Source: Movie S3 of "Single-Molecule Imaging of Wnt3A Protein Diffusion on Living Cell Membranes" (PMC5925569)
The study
The authors attach a fluorescent dye to purified Wnt3A, a secreted lipid-modified signalling protein, add it to living Drosophila cells in culture, and image single molecules to ask how the protein interacts with the plasma membrane.

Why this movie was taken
It is a control. Labelled Wnt3A was denatured at 90°C for 10 min before being added to Drosophila S2 cells, which do not express the Wnt receptor Frizzled. Cells sit on concanavalin A-coated glass, which makes them adhere and flatten, in buffer with 1% serum. Labelled protein was used at 1-2 nM. Single greyscale panel: the movie opens with a white-light image of the cells and later shows fluorescence under 635 nm excitation with inclined-sheet illumination, where bright signal reports the far-red dye (ATTO680 is the main dye in the paper; not stated for this movie). Camera rate 20-30 ms per frame; printed clock 0 to 20 s. Scale bar 10 µm.

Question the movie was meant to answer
After heat treatment, what fluorescent signal is seen at the cells, where is it, and how does it behave over time?

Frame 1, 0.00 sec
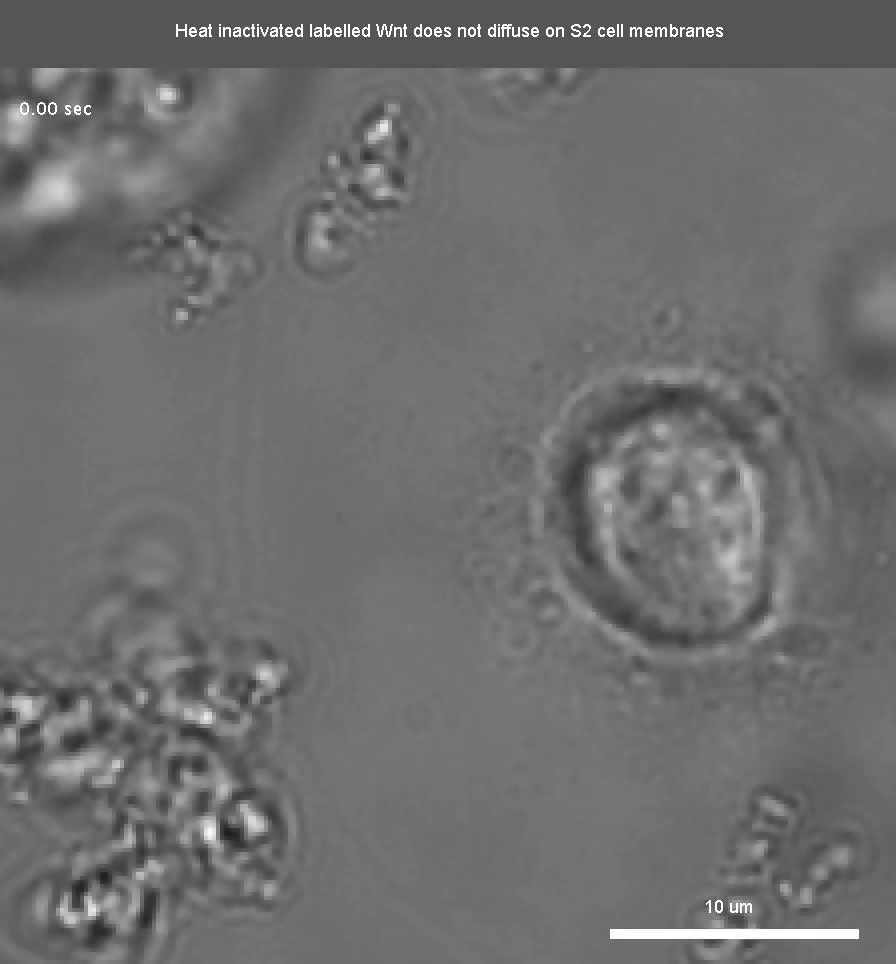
The system is a Drosophila S2 cell whose plasma membrane is offered a damaged ligand. Wnt3A is normally secreted carrying a covalently attached palmitoleate, which makes it poorly soluble in water, so it depends on carriers such as the serum protein afamin (PMC4775226). From other work, it signals by gripping Frizzled through both this lipid and its folded protein surface, and Wnt3 also interacts with heparan sulfate proteoglycans (PMC7725503). S2 cells are described here as lacking Frizzled, so any attachment would have to use lipids, glycans or other surface molecules. Heating should unfold the protein while probably leaving dye and lipid attached. The control therefore asks whether mobile membrane binding needs the native fold, or whether a sticky lipid or dye is enough.

At 0 s the image is white light, with contrast from refractive index, so it says nothing yet about where Wnt3A is. One cell has settled on the concanavalin A: its granular body, about 7 µm across, sits within a rim about 10 µm wide, and a fringe of fine granules and small ring-shaped bodies extends a further 3-4 µm on its near side, consistent with partial spreading. A very thin skirt could reach farther without being visible; a faint line crosses the open area about 13 µm from the rim, but its nature is unclear. A larger cell at the corner and another at the edge lie out of focus. The coarse clusters are probably cell debris or aggregates, places where denatured protein could also stick without any specific membrane interaction.

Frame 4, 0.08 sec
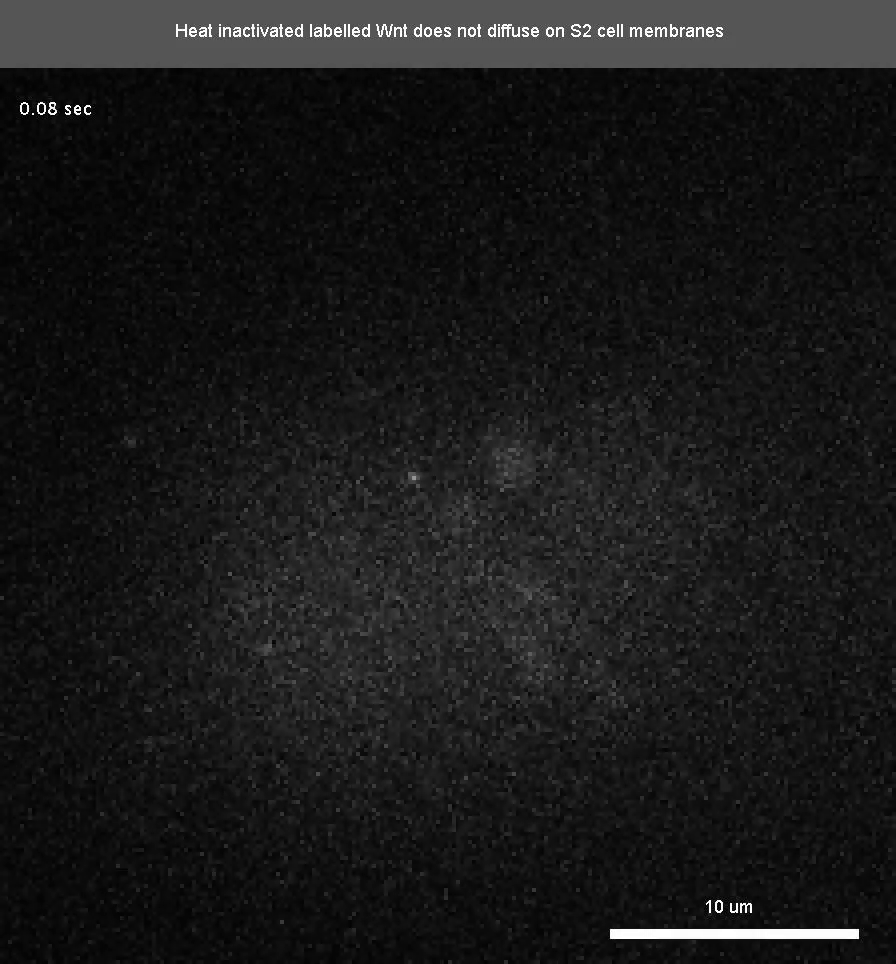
The heated Wnt3A shows no clear accumulation on the S2 cell. With fluorescence now on, neither the cell body nor its rim stands out as a continuous labelled membrane. The sharpest punctum lies 5-6 µm outside the cell's rim, just beyond the granular fringe, over what looks like bare substrate, and holds its place from 0.04 to 0.08 s. A much fainter one farther away is distinct at 0.08 s. These are probably denatured molecules or small aggregates stuck to the coated glass: unfolding exposes hydrophobic surfaces that adsorb readily. A lipid-anchored molecule diffusing at about 1 µm²/s would typically move only about 0.4 µm in 40 ms, so immobility needs a longer test.

Hazy patches about 1-2 µm wide lie just outside the cell's near margin, at the places where white light showed granules and ring-shaped bodies in the fringe. They are therefore probably these bodies, either autofluorescent or holding dye, rather than protein spread along the membrane. The broad glow extends well beyond the cell and is not outlined by it, so it probably reflects uneven illumination of dye in solution and background. The debris clusters, suggested earlier as possible sticking sites, do not light up distinctly here.

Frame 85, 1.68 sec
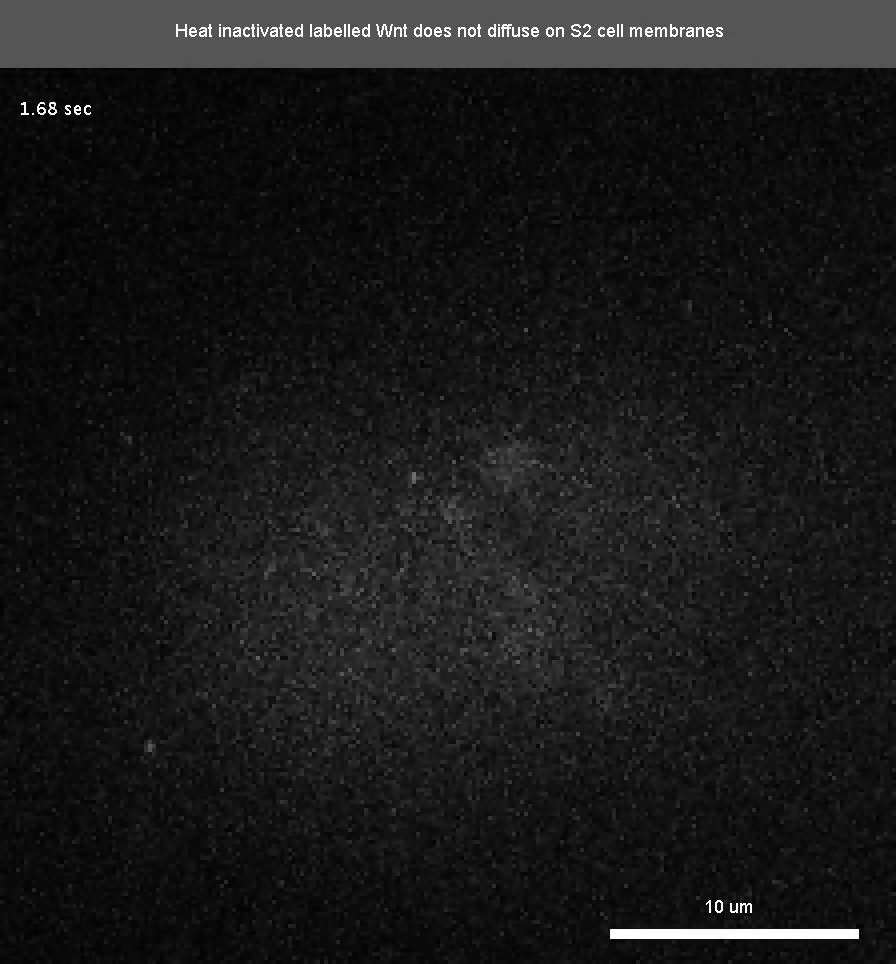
The heated Wnt3A is behaving mainly as adsorbed protein rather than as a mobile membrane lodger. The sharp punctum outside the cell's rim keeps its place within about 0.1 µm for 1.6 s, whereas free lipid-like diffusion at 1 µm²/s would carry a molecule about 2.5 µm. This is the longer test the last note asked for, and it supports a fixed attachment, probably of unfolded protein to the coated glass.

A second fixed punctum sits on the large granular cluster far from the focused cell. It is weakly lit from the first fluorescence frames and begins to brighten after about 1.4 s without moving, so this is dye signal changing on protein already attached, not a late arrival.

A third particle is not fixed: it appears beside the same cluster at 0.20 s, drifts about 0.7 µm, hovers, and is gone after 0.88 s. It is broader than the anchored punctum and far slower than a single protein in solution, so it is probably an aggregate loosely touching the glass or floating just above it.

No discrete molecules are seen travelling over the S2 cell. The hazy patches persist in place, which favours a fixed structure or autofluorescence over freely drifting material.

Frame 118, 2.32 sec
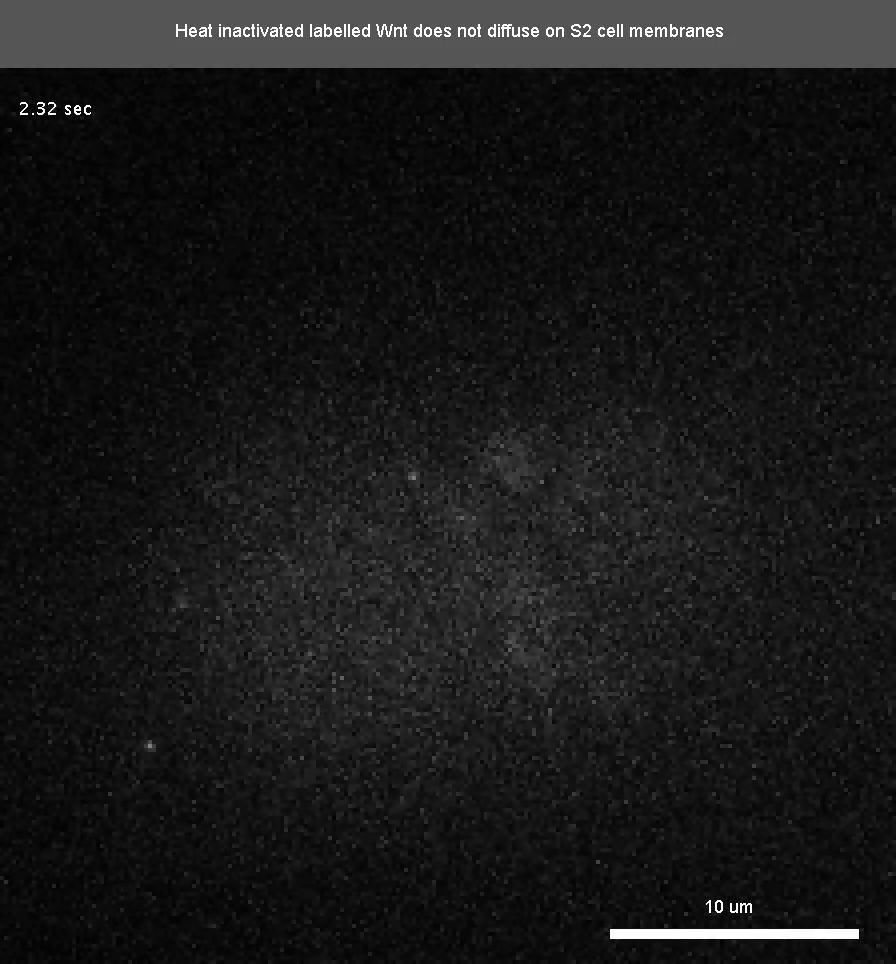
The denatured Wnt3A remains stuck rather than mobile, but one attachment is changing its signal. The punctum on the granular cluster has roughly doubled in brightness since about 1.4 s and levels off near 2.0 s, at an unchanged position. The punctum near the S2 cell's rim stays steady, so the illumination has not simply risen. A second dye on the same particle recovering from a dark state, reduced self-quenching, or a small shift in depth could each explain the increase; growth by adding protein is possible but not shown.

The punctum near the rim has now been fixed for about 2.3 s. Neither punctum spreads or drifts toward the cell, as expected for adsorbed unfolded protein, and neither has gone dark in a single step.

A faint spot over the open substrate at 1.68 s lies at the site of the faint punctum seen at 0.08 s, so it is probably the same weak attachment flickering at the edge of detection. Another spot appears only at 2.32 s, and could be a brief contact or noise. Protein still in solution would probably move micrometres within one exposure, so it would add to the haze rather than form spots.

The hazy patches stay in place, and no discrete molecule can be followed across the S2 cell membrane.

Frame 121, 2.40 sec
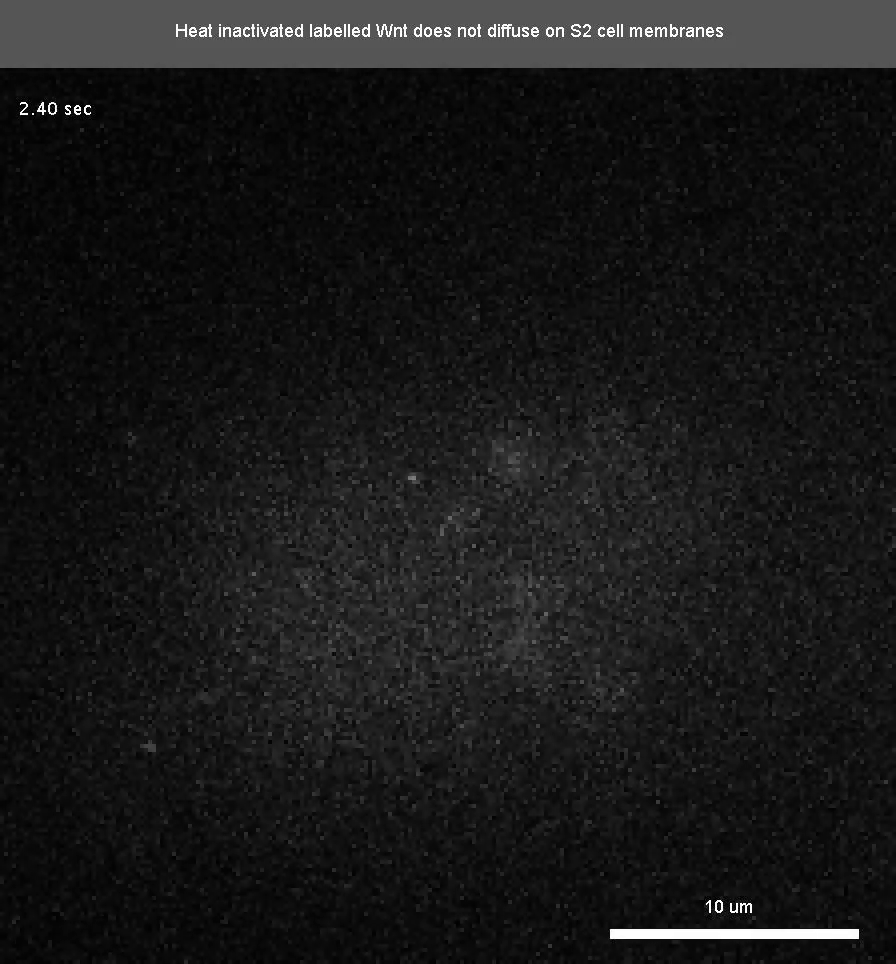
The heated Wnt3A still shows no mobile membrane-bound population: over these 80 ms both attachments hold their places. The punctum near the S2 cell's rim is steady, and the one on the granular cluster looks slightly dimmer at 2.36 and 2.40 s, but this lies within its usual frame-to-frame photon noise. It therefore gives no evidence of blinking, bleaching or release.

The faint spot that appeared at 2.32 s is gone by 2.36 s, consistent with a fleeting contact or noise.

At 2.40 s a faint streak, about 1.5 µm long, seems to lie between the nearer punctum and the cell, on the haze of one of the fringe granules. It could be one protein smeared while moving through solution, but membrane diffusion at 1 µm²/s would cover only about 0.3-0.4 µm per frame. Seen in one frame and no brighter than its surroundings by a clear margin, it is most simply noise on that haze.

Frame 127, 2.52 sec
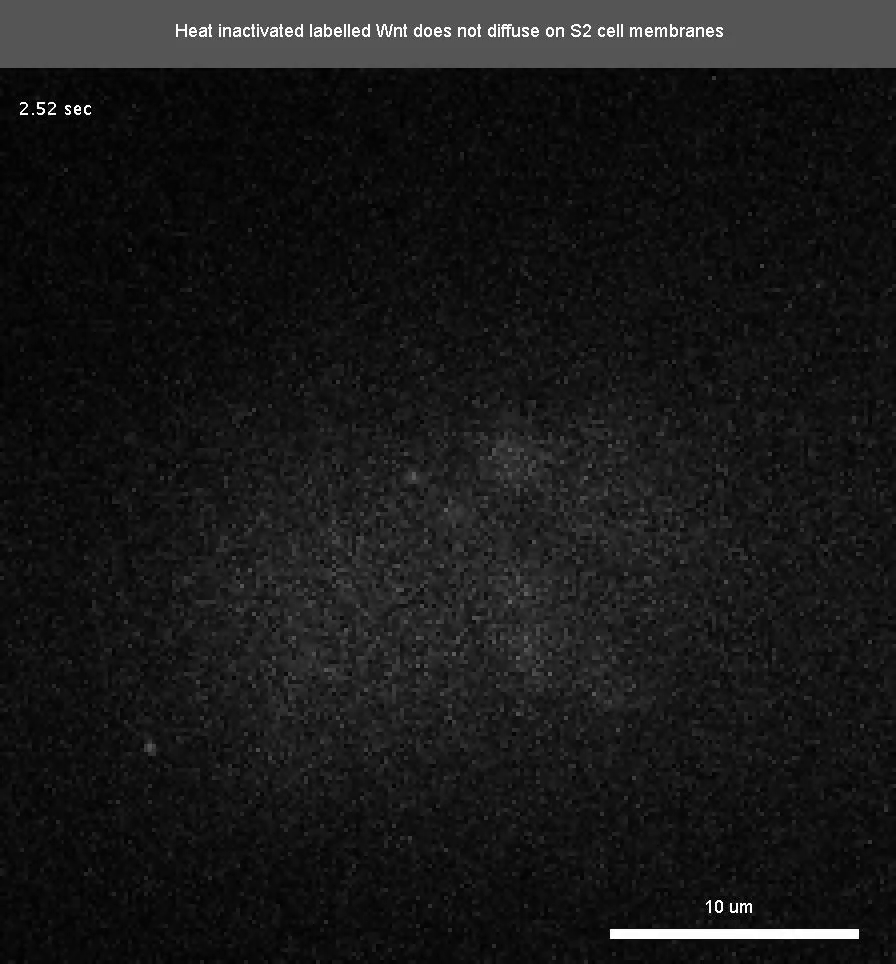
The heated Wnt3A stays anchored with no resolvable change in its dye signal. The punctum on the granular cluster and the one near the S2 cell's rim both keep their places from 2.40 to 2.52 s. Small ups and downs, such as the brighter cluster punctum at 2.48 s and the weaker rim punctum at 2.52 s, are close to photon noise and need no dye blinking or movement of a tethered molecule. The continued signal shows that neither protein has left its surface or bleached by this point.

The streak seen at 2.40 s is gone by 2.44 s, while the faint haze beneath it persists. With no position that can be linked from frame to frame, this does not show a molecule diffusing in the membrane, and noise on the haze remains the simplest reading.

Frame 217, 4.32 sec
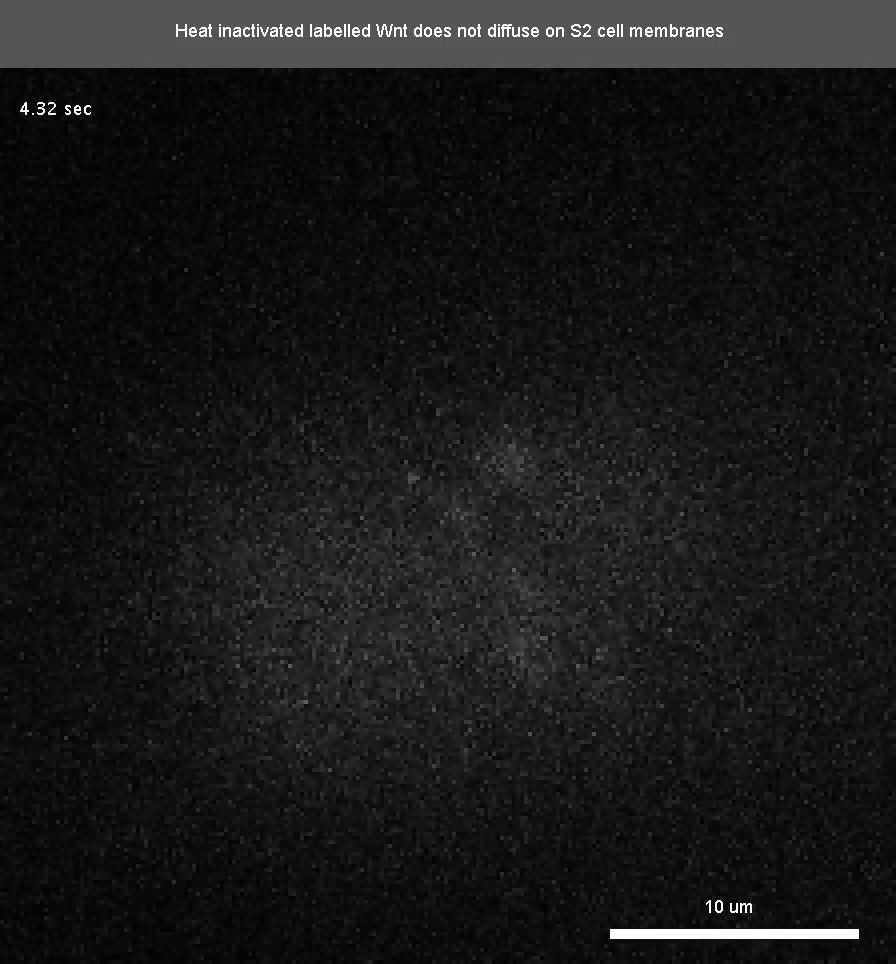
One adsorbed Wnt3A punctum has now lost its signal while the other stays anchored. The punctum on the granular cluster, bright through 2.68 s, falls to near background between 2.72 and 2.76 s, within a single 40 ms step, and only a faint trace remains at its site. Such an abrupt loss suggests bleaching of one dye, or release of the whole particle; its earlier doubling in brightness at a fixed position leaves open whether it carried more than one dye. A long dark state would look the same.

The punctum nearer the S2 cell keeps a steady brightness through 4.32 s. Membrane diffusion at 1 µm²/s would have carried a molecule about 4 µm in that time, so its attachment is firmly fixed.

A third particle appears about 8 µm from that punctum, beside the granular cluster, between 4.08 and 4.20 s. It is bright and compact, dark in one frame and back at exactly the same spot, then gone. This looks like a molecule held for about 0.1 s, blinking once before bleaching or leaving.

The haze keeps its position, which still favours a stationary source, and no denatured molecule can be tracked across the cell.

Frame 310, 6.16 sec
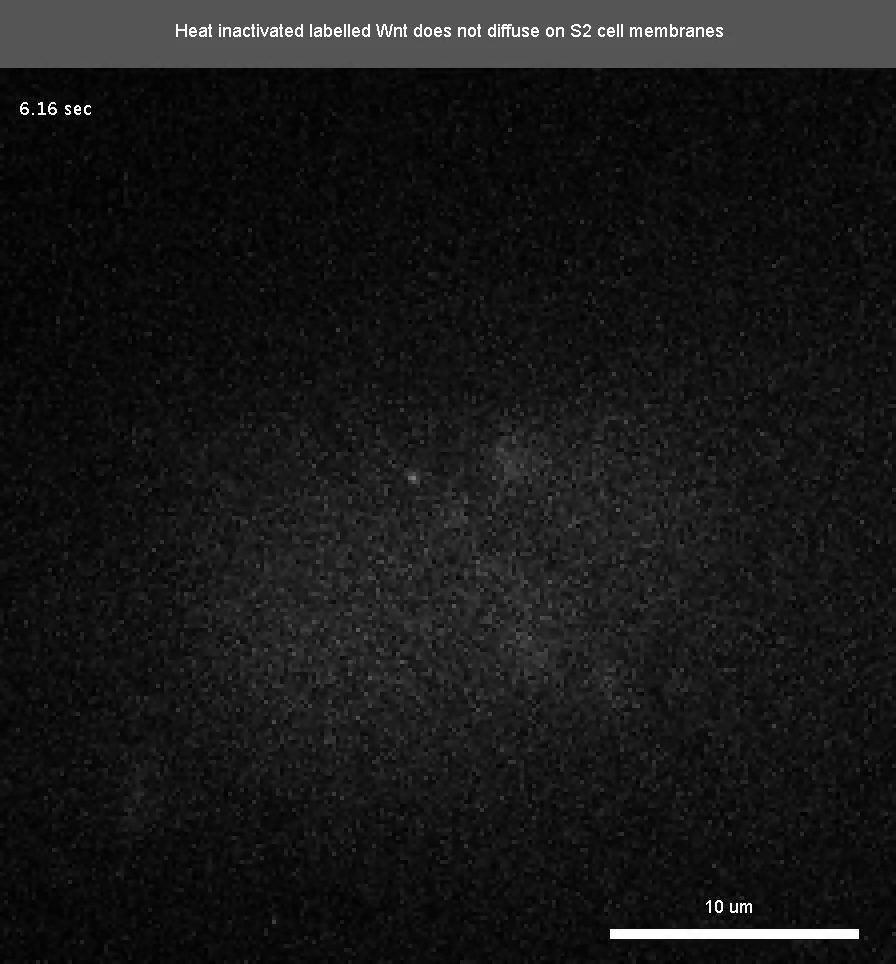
The heated Wnt3A keeps one firm attachment beside the S2 cell, while other contacts appear only briefly, some held and some moving. The punctum outside the rim stays at the same spot with steady brightness from 4.32 to 6.16 s; its small fluctuations are photon noise. Its survival for over 6 s without blinking could reflect several dyes on a small aggregate, though one durable dye, or a stable fluorescent contaminant, remains possible.

At 5.12 s a bright particle appears about 7 µm from the punctum, away from the cell, moves about 0.7 µm by 5.20 s and is gone by 5.24 s. That rate, of the order of 1 µm²/s, is far too slow for a single protein in solution. It is probably an aggregate passing through focus or sliding briefly along the surface. From 5.48 to 5.64 s another spot, at a similar distance, holds one position for five frames before vanishing, as a short-lived adsorbed molecule would. Two fainter spots at 4.96 s, one of them at the edge of the granular cluster, are briefer.

The haze stays put, and no molecule can be linked into a path across the cell itself.

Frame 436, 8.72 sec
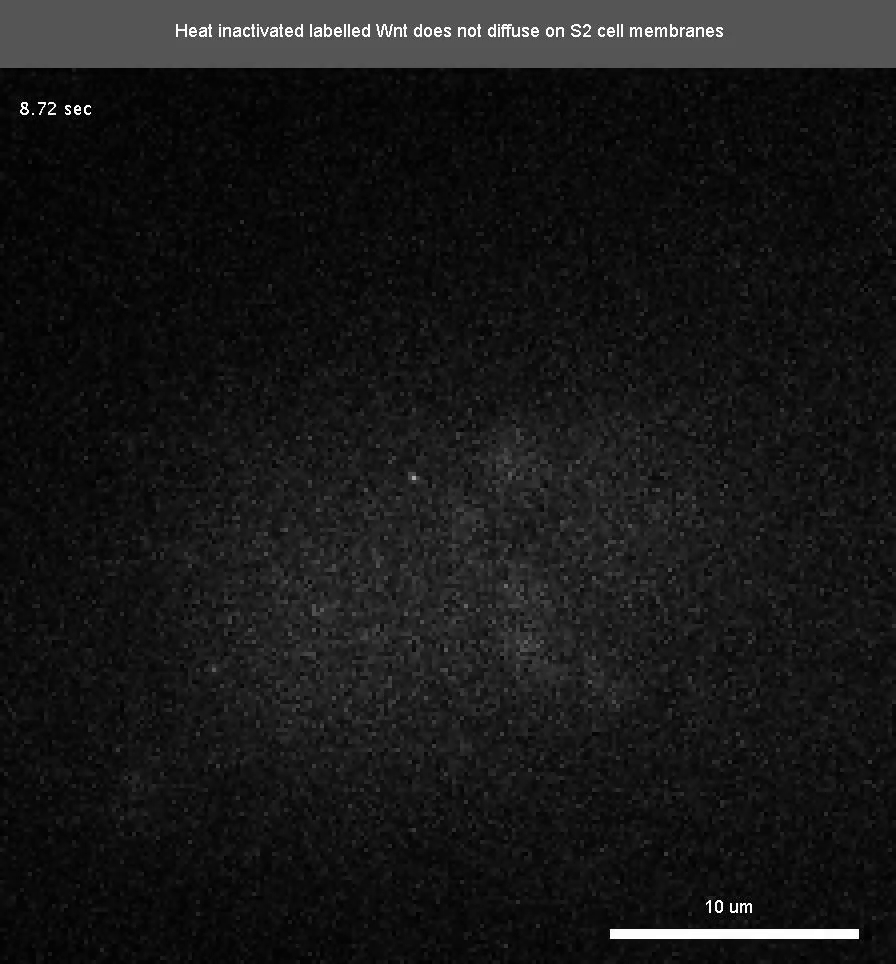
Heated Wnt3A is now making more frequent transient visits to the open region outside the S2 cell, while one particle stays firmly attached. From 6.88 to 7.00 s a bright spot sits still about 3 µm from the persistent punctum, on its side away from the cell. It is gone at 7.04 s, when two spots about 2 µm apart appear roughly 5 and 7 µm from the punctum. The nearer of these is followed from frame to frame for about 0.9 µm until 7.20 s and is gone by 7.24 s; the other lasts one frame. Whether the first spot and the moving one are the same particle cannot be told.

The moving spot is broader than the anchored punctum and travels at about 1 µm²/s. That speed would suit a lipid-anchored molecule, but the spot lies well beyond the visible cell, so an aggregate drifting through focus or sliding on the surface is likelier, unless a thin skirt of membrane extends unseen beneath it. Further spots between 7.28 and 8.72 s last one to a few frames, several of them stationary.

The persistent punctum keeps its place and brightness throughout, which strengthens the case for fixed adsorption. The haze stays put, and no signal builds up on the cell body.

